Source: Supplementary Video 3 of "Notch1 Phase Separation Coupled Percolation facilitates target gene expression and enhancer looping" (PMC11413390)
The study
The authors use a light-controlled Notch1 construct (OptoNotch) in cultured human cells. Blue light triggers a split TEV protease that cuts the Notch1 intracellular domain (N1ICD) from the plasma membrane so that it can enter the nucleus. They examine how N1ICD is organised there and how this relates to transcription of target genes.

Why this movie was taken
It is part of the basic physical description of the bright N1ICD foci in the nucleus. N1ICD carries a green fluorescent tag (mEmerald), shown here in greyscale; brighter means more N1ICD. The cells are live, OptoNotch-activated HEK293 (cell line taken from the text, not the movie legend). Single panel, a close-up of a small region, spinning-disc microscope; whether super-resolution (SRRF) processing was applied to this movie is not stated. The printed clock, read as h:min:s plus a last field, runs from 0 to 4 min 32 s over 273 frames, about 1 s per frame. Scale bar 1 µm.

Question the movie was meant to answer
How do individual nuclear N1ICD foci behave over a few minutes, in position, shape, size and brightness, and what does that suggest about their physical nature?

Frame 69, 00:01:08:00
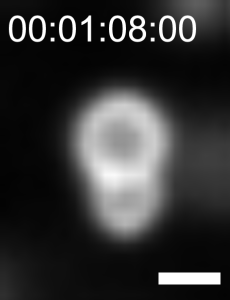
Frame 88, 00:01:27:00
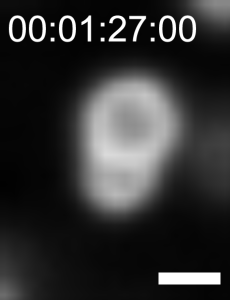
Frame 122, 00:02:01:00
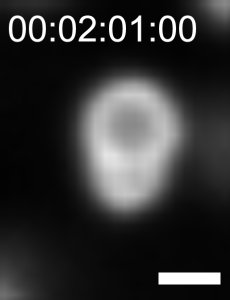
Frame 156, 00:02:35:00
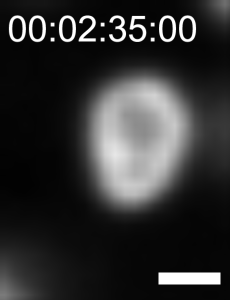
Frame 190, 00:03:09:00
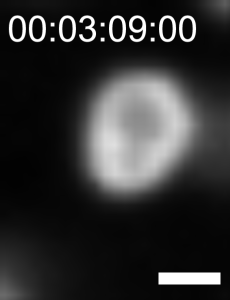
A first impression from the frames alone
Fusion in two stages: outlines merge first, and the N1ICD-rich wall between the two interiors opens later. Seen: the outer neck is already about as wide as the smaller body near 0:35-0:55, yet a bright band still separates two dim centres at 1:33-1:41. The band fades gradually and a dim channel links the centres by about 2:27-2:35. It stays mostly open to the end. Known: simple one-phase droplets have no internal wall, so their contents should join as the neck opens. Inference: the N1ICD-rich shell may be a separate, more viscous phase that delays core mixing, so outer coalescence and content mixing are separate steps. Tilt of a stacked pair could mimic the opening, and this is a single event.

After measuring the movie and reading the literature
Fusing hollow Notch droplets keep a temporary wall
In one filmed merger of two Notch1 droplets in a living nucleus, a bright wall between their dim interiors was still visible after the notch in the outer outline had nearly gone, and it faded gradually and then visibly opened off-centre about a minute later.

What cannot be settled comes first. This is one event in one focal plane; there is no z-stack, no label for the interiors and no second timed fusion. Content mixing and shell viscosity are therefore untested.

The movie shows a larger hollow N1ICD body (about 1.5 µm) merging with a smaller one (about 0.95 µm). Hollow bodies should meet with two shells between them, so a wall is expected. The question is whether it outlasts the smoothing of the outline.

In this event it does (1 of 1). The neck notch falls from 0.20 µm to about 0.05 µm by 1:15, later than the first reader judged. The easiest in-plane path between the two dim centres is still at 214 grey levels at 1:44, then falls to 176 by 2:34, where no barrier remains. Nine combinations of averaging and margin agree on that end point. A dip across the wall deepens from 0-3 levels (frames 75-115) to 25 (frame 180), off-centre, with bright patches at the sides.

The same measurement also speaks against a clean two-stage process. Barrier height above the lower centre falls steadily from 74 to 39 levels before 1:45, partly because the lower centre brightens. The wall is better described as thinning gradually and then opening, while the outline is still rounding (tau 120 s).

A blurred shell on the measured outline cannot make the early band without a wall. Model values fit a wall two shells thick at 0:59, one shell thick at 1:44 and holed by 2:34, but a thicker wall with a small pore fits nearly as well, and a pore of 130 nm radius is almost invisible. A filled or shrunken lower cavity behind an intact wall would stay much brighter than seen at 2:34. Rigid tilt would end too small.

Points against: the small body has no resolved centre before about 0:40, and its far edge sharpens between 0:45 and 1:00, so it may have moved into focus or become hollow then. The upper edge also changes sharpness around 2:20, so some tilt during opening is possible.

The paper's Fig. 3E shows two rings with a shared junction and, later, one ring; neither figure nor text passages found describe its opening. What remains new is the timing and the off-centre opening. A separate viscous phase is unnecessary, since any liquid shell leaves such a film.

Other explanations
1. Tilt or focus. Modelled rigid tilt of two intact spheres shrinks to about 6,400 px² and 90 px; the movie ends at 9,340 px², 101 x 118 px, near the 102 px expected for volume-conserving fusion. FOR it: the edge of the lower pole sharpens from 25-27 to 34 between frames 30-45 and 60 and to 38 by frame 110, so the small body may have come into focus or grown a shell then. Left, right and lower edges are steady at frames 110-160, but the upper edge jumps (38 to 58) at about frame 140, so a focus or tilt change during opening is not excluded. Sole cause 5%; contribution 35%.
2. The lower cavity shrinks rather than the wall opening. FOR: wall-to-rim distance falls from ~53 to ~27 px and the lower centre brightens. AGAINST: an intact wall or a filled lower lobe on the frame-155 outline gives 214-245 with a dip of 0-2; data are 180 and 19. Sole cause 10%; contribution likely.
3. Neck interior already wide open. Model 157-161 against data 217-231 at frames 60-105. 5%; a pore up to about 0.26 µm wide cannot be excluded.
4. Lower body first solid, wetting the larger shell. FOR: no resolved centre before ~0:40. AGAINST: rim and dip by 1:00. 25%.
5. Bleaching or processing. Signal steady, no saturation. SRRF use not stated. 5%.

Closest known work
Nearest: PMC11413390 (source, opened): hollow N1ICD shells fuse and a still shows two rings with a shared junction. Left as new: the time course of that wall against the outline, and its off-centre opening, in one event.
PMC11465050 (opened, keyword passages): poly-PR hollow nuclear condensates proposed to fuse into larger hollow spheres; inferred from sizes, no walled intermediate in the passages read.
PMC13674738 (opened, keyword passages): N1ICD-eGFP puncta fuse and separate, imaged every 5 min; no shell or wall in the passages read.
PMC12594852 (opened, keyword passages): FUS-ERG/DNA hollow co-condensates; no fusion wall in the passages read.
PMC10275875 (opened, keyword passages): vacuoles burst at the edge of DNA droplets; related film opening, not fusion of two hollow bodies.
Not checked: primary paper on TDP-43 anisosomes (not returned by) and soap-film or double-emulsion coalescence physics (general knowledge).

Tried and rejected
Rigid tilt as sole cause: rejected by final area and width. No-wall shell plus blur: rejected for early frames. Filled lower lobe or intact wall late: rejected. "Wall unchanged to 1:45": rejected by my own barrier-height measure, which falls from the start. Timing from fitted wall excess: not used, because of a late misfit floor of 32-48. Neck-minimum detector lost after frame 28: not taken as closure. The first notch script crashed and was rerun; the exponential fit of wall excess did not run and is not used. Videos 2, 5, 6: unresolved foci, a 3D rendering, one growing ring.

